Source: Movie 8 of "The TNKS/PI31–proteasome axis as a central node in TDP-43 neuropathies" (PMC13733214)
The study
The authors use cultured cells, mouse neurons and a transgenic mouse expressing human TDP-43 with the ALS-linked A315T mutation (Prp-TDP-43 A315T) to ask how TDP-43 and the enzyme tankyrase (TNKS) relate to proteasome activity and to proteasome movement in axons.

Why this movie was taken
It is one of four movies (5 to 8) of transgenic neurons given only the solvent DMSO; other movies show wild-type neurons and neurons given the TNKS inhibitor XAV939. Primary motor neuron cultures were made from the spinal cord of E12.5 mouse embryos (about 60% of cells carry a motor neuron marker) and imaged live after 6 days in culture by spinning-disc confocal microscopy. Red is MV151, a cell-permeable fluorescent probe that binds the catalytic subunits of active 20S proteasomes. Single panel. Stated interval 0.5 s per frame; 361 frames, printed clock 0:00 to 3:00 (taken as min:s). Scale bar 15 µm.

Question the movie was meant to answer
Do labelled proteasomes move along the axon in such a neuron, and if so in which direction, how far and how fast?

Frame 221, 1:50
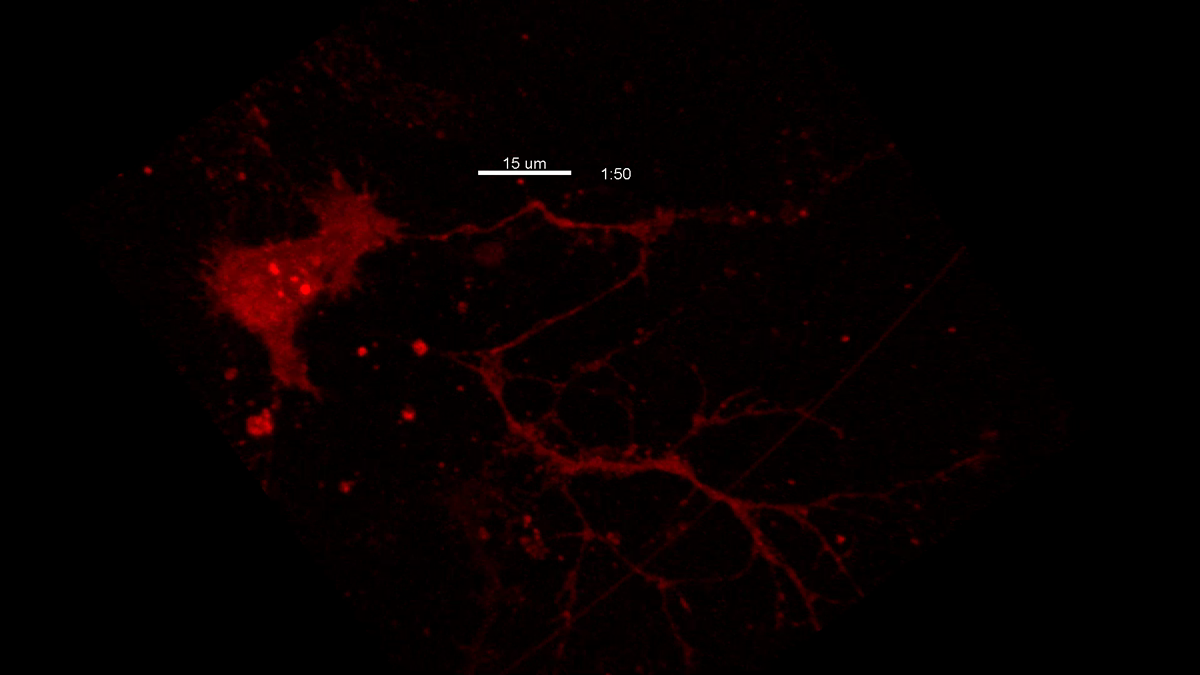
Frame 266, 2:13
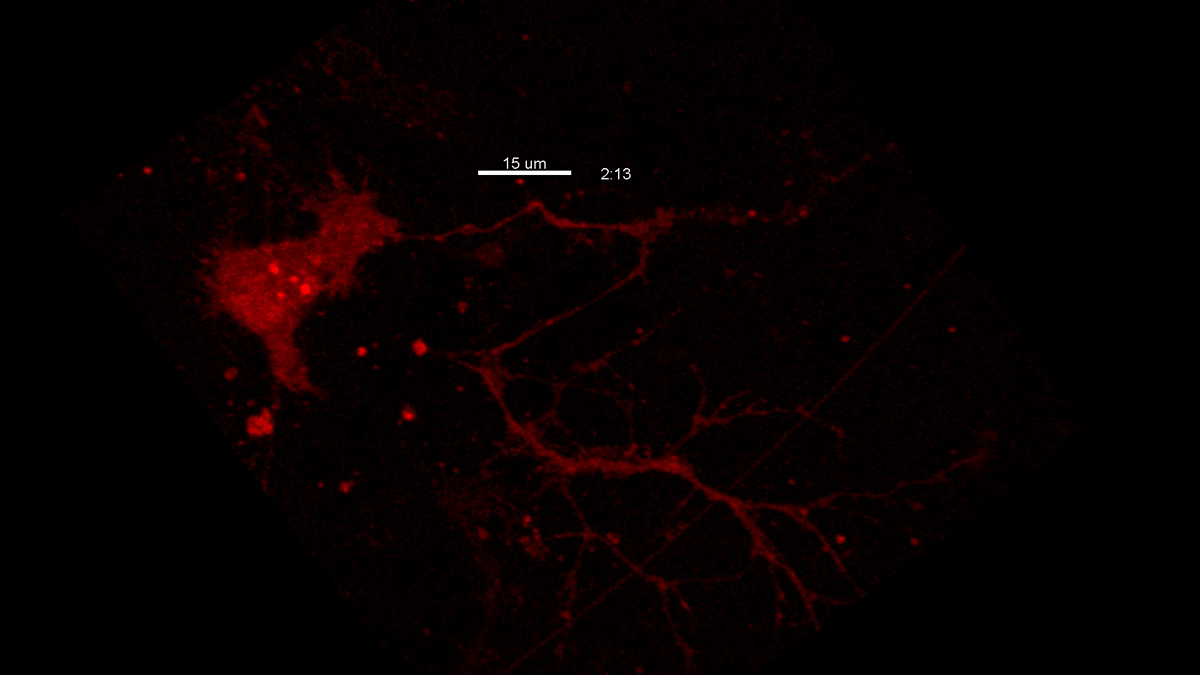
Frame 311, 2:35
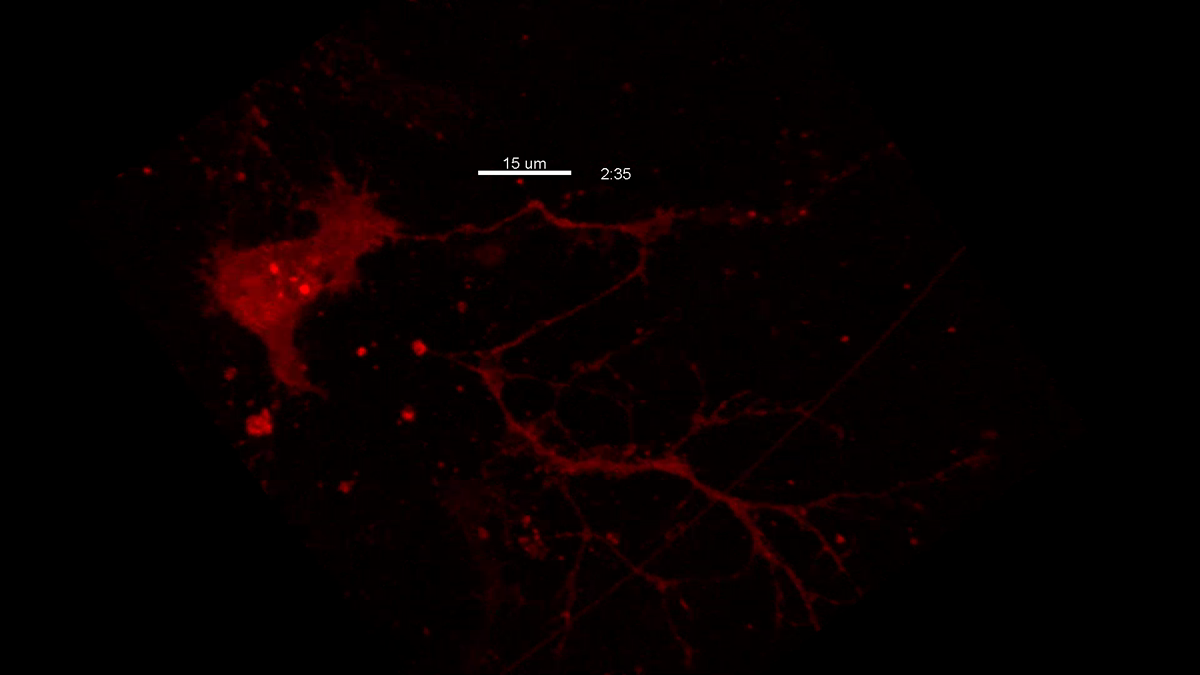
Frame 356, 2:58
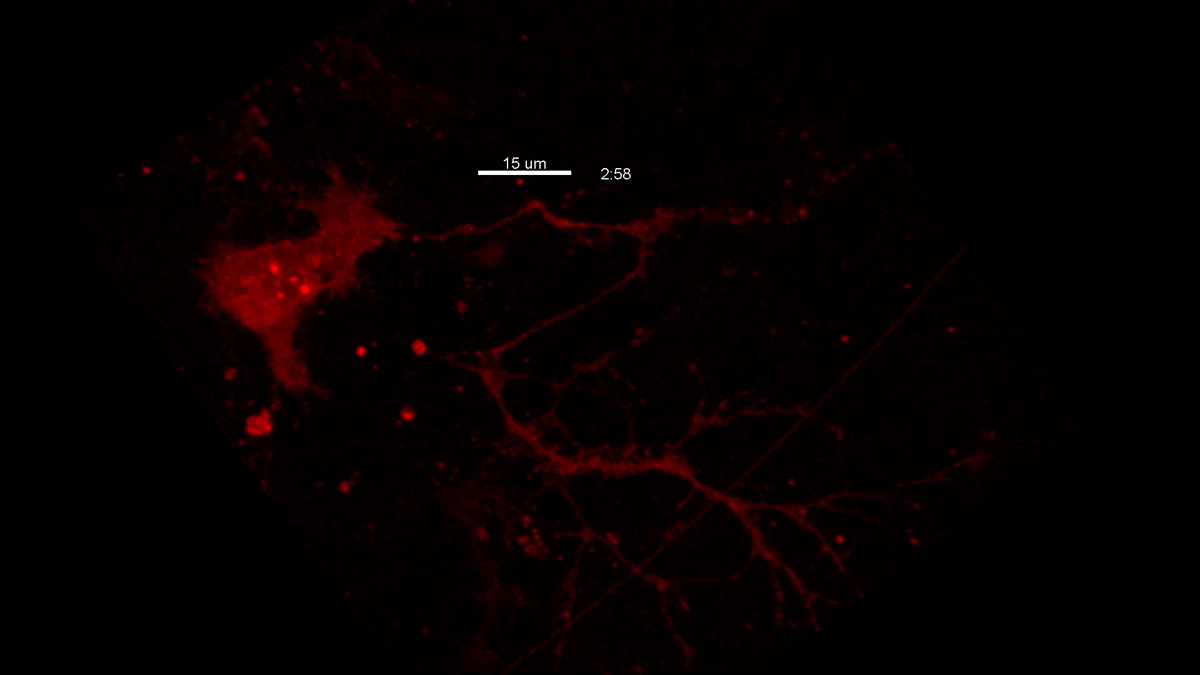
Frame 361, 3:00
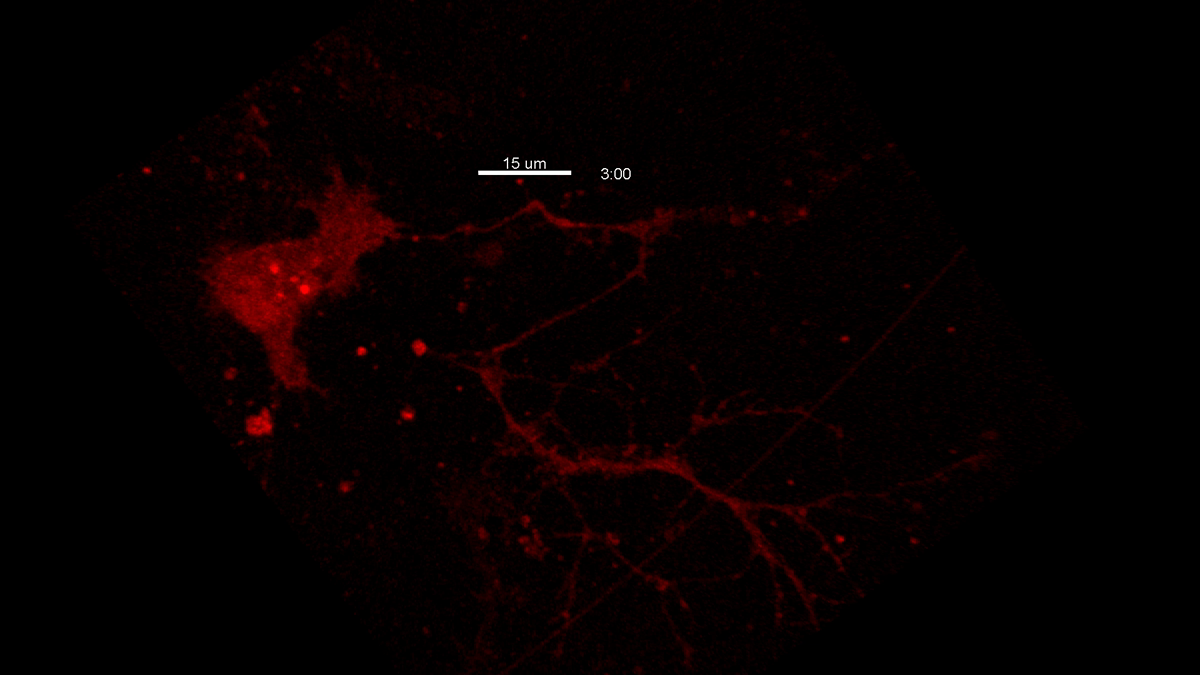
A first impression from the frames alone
Two independently moving labelled points converge, become one brighter point and stay together. Frames and notes: two points about 1 µm apart at 2:35 become one point by about 2:45, roughly twice as bright as either was just before, despite bleaching. It stays single to 3:00. Established knowledge: autophagosomes, late endosomes and lysosomes travel along neurites and can fuse, whereas free proteasome particles are not known to fuse. Inference: the cargo may be a membrane organelle carrying proteasomes or trapped probe, so 'proteasome transport' here could partly be degradative-organelle transport. Optical overlap of two paused cargoes is an equally simple explanation.

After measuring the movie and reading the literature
Two labelled axon spots meet and look single
Two slow fluorescent spots in one neuron's thin process met and looked like one spot of about their summed brightness for the last 12-13 seconds of a movie, but in a wild-type movie of the same study 5 of 6 such overlaps came apart again, so fusion is not shown.

What cannot be tested comes first: with one colour, no organelle marker and only 12-13 s after contact, this movie cannot show whether the two spots fused.

In a neuron carrying the ALS-linked TDP-43 mutation, two proteasome-probe spots lie in the thin process beside the cell body. Both creep toward the soma by hops and pauses, at 0.03-0.05 µm/s averaged over about a minute, the trailing one briefly at about 0.15. The trailing spot catches the leading one. At frames 313-324 they are distinct, equally bright and 1.0 µm apart; at 330-336 they form one elongated spot; from 337 one spot, tightening until the movie ends. The first reader saw a real event, completed nearer 2:48 than 2:45. It is one event in one process.

The proposed brightness test is compatible with simple addition. Summed light was 3,008 before and 3,017, then 3,454, after; a box over the whole stretch stays level. The peak rises 1.4-fold and then two-fold as the light concentrates. The match is rough: fitted sums dip to 2,141-2,430 during contact, and compression refreshes the picture only every 12 frames. Fusion predicts additive light, but so do two cargoes lying side by side.

The other movies show how little a single spot proves. In one wild-type cell (Movie 1), 5 of 6 overlaps I followed came apart. A mover passed two parked spots in turn, brightening each and leaving it; two movers crossed; and three spots collapsed into one, of which one left after about 10 s while the remainder looked single for about 90 s before splitting. One of the six counts the other way: two spots joined near frame 313 and stayed single for about 24 s to the end, without the peak doubling. Movie 6 (Tg) shows convergences whose outcomes are ambiguous, and in Movie 5 (Tg) a faint mover passes a bright spot. Movies 7 and 13 were uninformative. So the reversible cases counted are wild-type, and no rate for mutant cells is claimed.

Optical overlap is the best reading (about 75%); tethering and fusion remain possible. Published work on axonal autophagosomes estimates fusion at about 0.7% of encounters, relevant only if these cargoes are of that kind, which is unknown. The paper reports speed, displacement and direction, and the text read describes no merging; its Fig. 8 kymographs could not be opened, and supplementary Figs S3-S6 show none. Longer imaging with an organelle marker would decide.

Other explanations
(a) Tethering or clustering without fusion: equally additive; 1 of 6 WT overlaps lasted to the end of its movie; not excluded; about 15%. (b) Membrane fusion of autophagosome, late endosome or lysosome carriers: fits slow, hopping motion toward the soma and near-conserved light; against it, 5 of 6 WT overlaps reversible and a published estimate of about 0.7% fusion per autophagosome-endolysosome encounter (applies only if the cargo is of that kind); about 8%. (c) Compression, drift or refocus artefact: timing and peak height are affected, but the approach spans many 12-frame groups and drift is small; about 2%. Cargo identity is a separate, untested question: MV151 alone cannot tell proteasomes on or in an organelle from clustered proteasomes or trapped probe.

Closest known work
PMC12005456 (opened) is the nearest opened: axonal autophagosomes meet many endolysosomes but fuse in about 0.7% of encounters. Same: cargoes meeting in axons. Different: identified organelles in hippocampal neurons, partly model-based; no proteasome probe. What is left as new: only a description of MV151 spots overlapping, mostly reversibly. PMC13733214 (opened): proteasome transport, no merging in the text read. PMC12005423 (search result only): autophagosomes and endosomes merged in axons by overexpressed alpha-synuclein. PMC4751371, PMC7081975, PMC11864681 (search results only): proteasomes delivered to vacuole or lysosome; not axonal merging.

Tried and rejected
First crop hit the wrong process. Flank-median photometry was unstable because the flanks include the other point, and early two-Gaussian fits on group profiles were unstable; replaced by fits with a linear shaft. A gain of light beyond the sum (3,454 v 3,008) was rejected because box sums do not rise. My earlier wording that the main event outlasts the longest WT overlap seen to split was wrong: a WT overlap of about 90 s later split. Fusion as the preferred reading was rejected on that control. A folder for a movie I had not opened appeared in /data and was displayed once; it is not used. The primary paper on autophagosome fusion was not open.

